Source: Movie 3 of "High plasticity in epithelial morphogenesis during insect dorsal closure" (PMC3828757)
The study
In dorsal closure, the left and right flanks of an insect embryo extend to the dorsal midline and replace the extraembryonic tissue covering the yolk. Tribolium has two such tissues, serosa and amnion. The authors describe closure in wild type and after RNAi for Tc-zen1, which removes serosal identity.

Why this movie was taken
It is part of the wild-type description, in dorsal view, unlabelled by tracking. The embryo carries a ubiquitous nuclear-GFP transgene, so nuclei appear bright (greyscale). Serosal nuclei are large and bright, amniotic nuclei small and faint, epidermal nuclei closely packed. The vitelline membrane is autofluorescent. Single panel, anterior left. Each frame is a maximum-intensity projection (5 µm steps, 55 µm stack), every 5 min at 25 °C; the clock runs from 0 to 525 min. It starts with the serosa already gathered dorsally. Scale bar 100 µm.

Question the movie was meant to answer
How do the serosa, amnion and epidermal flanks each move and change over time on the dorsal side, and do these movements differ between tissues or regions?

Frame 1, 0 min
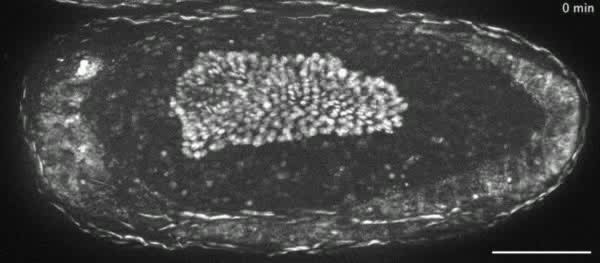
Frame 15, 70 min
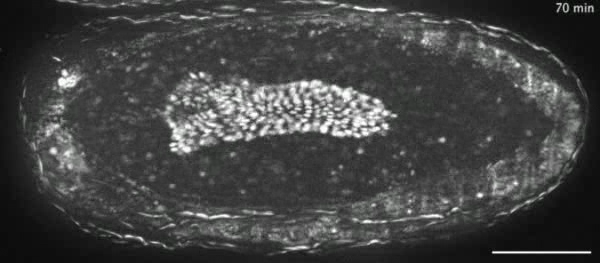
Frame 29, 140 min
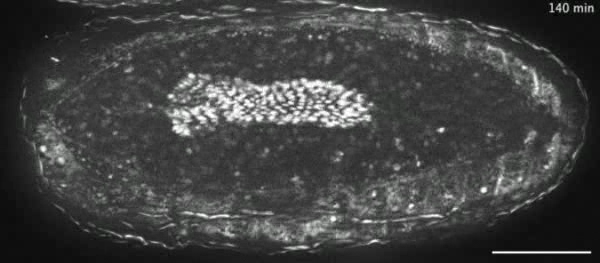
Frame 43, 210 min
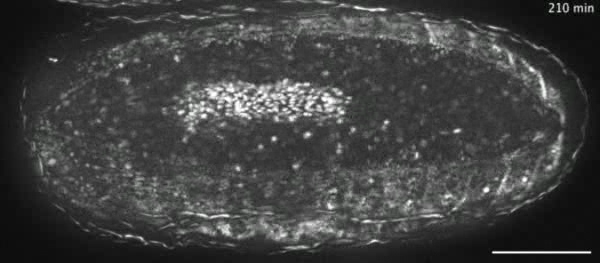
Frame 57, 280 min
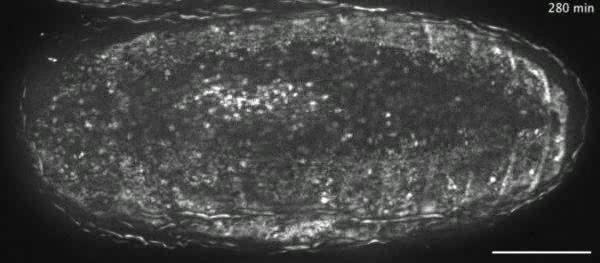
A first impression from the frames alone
The flanks converge at a similar rate before, during and after the serosa leaves the surface. Seen: the mid-trunk gap shrinks at about 0.2 to 0.35 µm per minute from about 180 to 33 µm, with no clear slowing when the serosa breaks up by 280 min or is almost gone by 415 min. Inference: visible serosal contraction does not set the pace, so the epidermis or amnion may drive much of the closure. A sunken serosa that still pulls could also maintain the rate. One embryo and coarse measurements limit this.

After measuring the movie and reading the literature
Beetle flanks close steadily as serosa disappears
In one of two normal beetle embryos examined, the gap between the flanks narrowed at nearly the same average speed while the outer membrane on the back broke up and vanished, then slowed at the end; which tissue pulls was not tested.

As a beetle embryo closes its back, two flanks of epidermis move over the yolk while the serosa, already gathered into a bright disc, sinks and dies. The first reader saw the flanks converge at a similar rate throughout and inferred that the serosa does not set the pace.

Two limits come first. The deciding test, ablation of each tissue, cannot be run here. And the one other wild-type embryo speaks against constancy: in Movie 1 the flank almost stops after about 450 min while serosal remnants linger. Bleaching and an oblique view weaken that comparison, but the count is one of two.

In Movie 3 the rate claim holds for the averaged gap up to 415 min. Reading the authors' tracked epidermal nuclei, the gap closes at 0.28 µm/min while the disc is intact, 0.29 while it breaks up, and 0.33 when it is nearly gone. Serosal area falls from 11,999 to 1,137 µm2 by 280 min and 86 by 350 min. Four of five nuclear pairs do not slow across this loss and the fifth barely changes; all five slow after 485 min. The average is then 0.12, matching the paper's final slow phase.

'Similar rate' also hides changes. The top flank roughly doubles its speed as the serosa vanishes while the bottom one slows; a small roll may explain part of this. Correcting roughly for egg curvature raises the early rate to about 0.4. Single pairs vary from about 0.11 to 0.50. Mediolateral pulses of 4-5 µm per frame fade to 0.2, as the authors describe.

Both serosa-less Tc-zen1 RNAi embryos close slowly, then fast. One cleanly read pair covers 181 to 69 µm at 0.78 µm/min, against roughly 0.4 for the matching wild-type pair. A second, by eye, gave 0.73; a contaminated third gave 0.48. So serosa is not required for rapid flank advance in that embryo. RNAi also alters tissue amounts and slows the whole process, so it does not isolate the serosa's pull.

Whether a sunken serosa still pulls, and whether amnion, epidermis or flexure drives closure, is untested. The authors favour a serosa that promotes closure. The source already reports closure without serosa and the phases; Fig. 4, made from this movie, shows paths but no speeds. Flank advance after serosal internalisation is described in Megaselia. What remains new is a rate from one embryo: low to modest interest.

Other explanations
1. The sunken serosa keeps pulling on the amnion from within the yolk. For: the paper says it exerts force as it sinks; dorsal organs persist below the surface. Against: RNAi flanks advance without it. About 20%; not excluded by a surface projection.
2. Coincidence of compensating changes: pulsing phase handing over to smooth phase, top flank speeding up while bottom slows, roll and curvature. For: flank asymmetry, midpoint drift, pulse decay, higher corrected early rate, and no constancy in Movie 1. About 50% as a contributor; compatible with the main reading.
3. Serosal degeneration does help closure, and its steady loss hides the effect. For: in Movie 1 slow flanks go with lingering serosa; the authors favour a productive serosa. Against: no step in Movie 3. About 20%. Movie 1 may also be bleached or unwell.
4. Measurement artefact (brightening epidermis, 55 µm stack). Against: the authors' tracked nuclei show it. About 5%.
5. Ventral flexure sets the pace: described in the paper, not separable here. About 15%.

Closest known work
Nearest: PMC3828757 (source; opened). Same movie, already reports closure without serosa, the three phases, and a slower whole process after RNAi. Left as new: only the flank-gap rate measured across serosal loss, in one embryo.
PMC4786423 (opened, passages): Tribolium serosa drives withdrawal and facilitates its final stages during closure; two dorsal organs. No flank speed across serosal loss in the passages read.
PMC5851697 (Megaselia; opened, passages): epidermal flanks progress and seam after the serosa is internalised. Same idea, another species; no constant-rate test in the passages read.
PMC11274815 (opened, passages): Tc-zen1 RNAi series; no flank kinetics found.
PMC9148979 (Drosophila; search opening only, not opened): force sharing between amnioserosa and epidermis. Drosophila force redundancy is recalled background; the search for it gave no direct match.

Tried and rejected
Circle-template linking of the tracked movie failed: trails captured the detector; replaced by track-tip reading. Optical-flow advection missed the authors' endpoints early on; weak support only. Serosal area after about 385 min contains epidermis and was discarded. RNAi pair b picked up neighbouring tracks; its readings (1.01, 0.59, 0.58, 0.22 µm/min in successive windows from 600 to 860 min; 0.48 over 600-740) are reported but not relied on. Pair a itself slows to 0.54 then 0.31 after 740 min. An RNAi clock off by 10 min in a check was corrected in a check. Scale-bar detection for Movie 5 failed, so no speed is quoted for it. Pulse period (11.7 or 23.3 min by region, low spectral power) is not claimed. My earlier comparison of one RNAi pair with the wild-type average of 0.35 was unfair, because single wild-type pairs reach 0.50; it is replaced by the matched anterior pair.

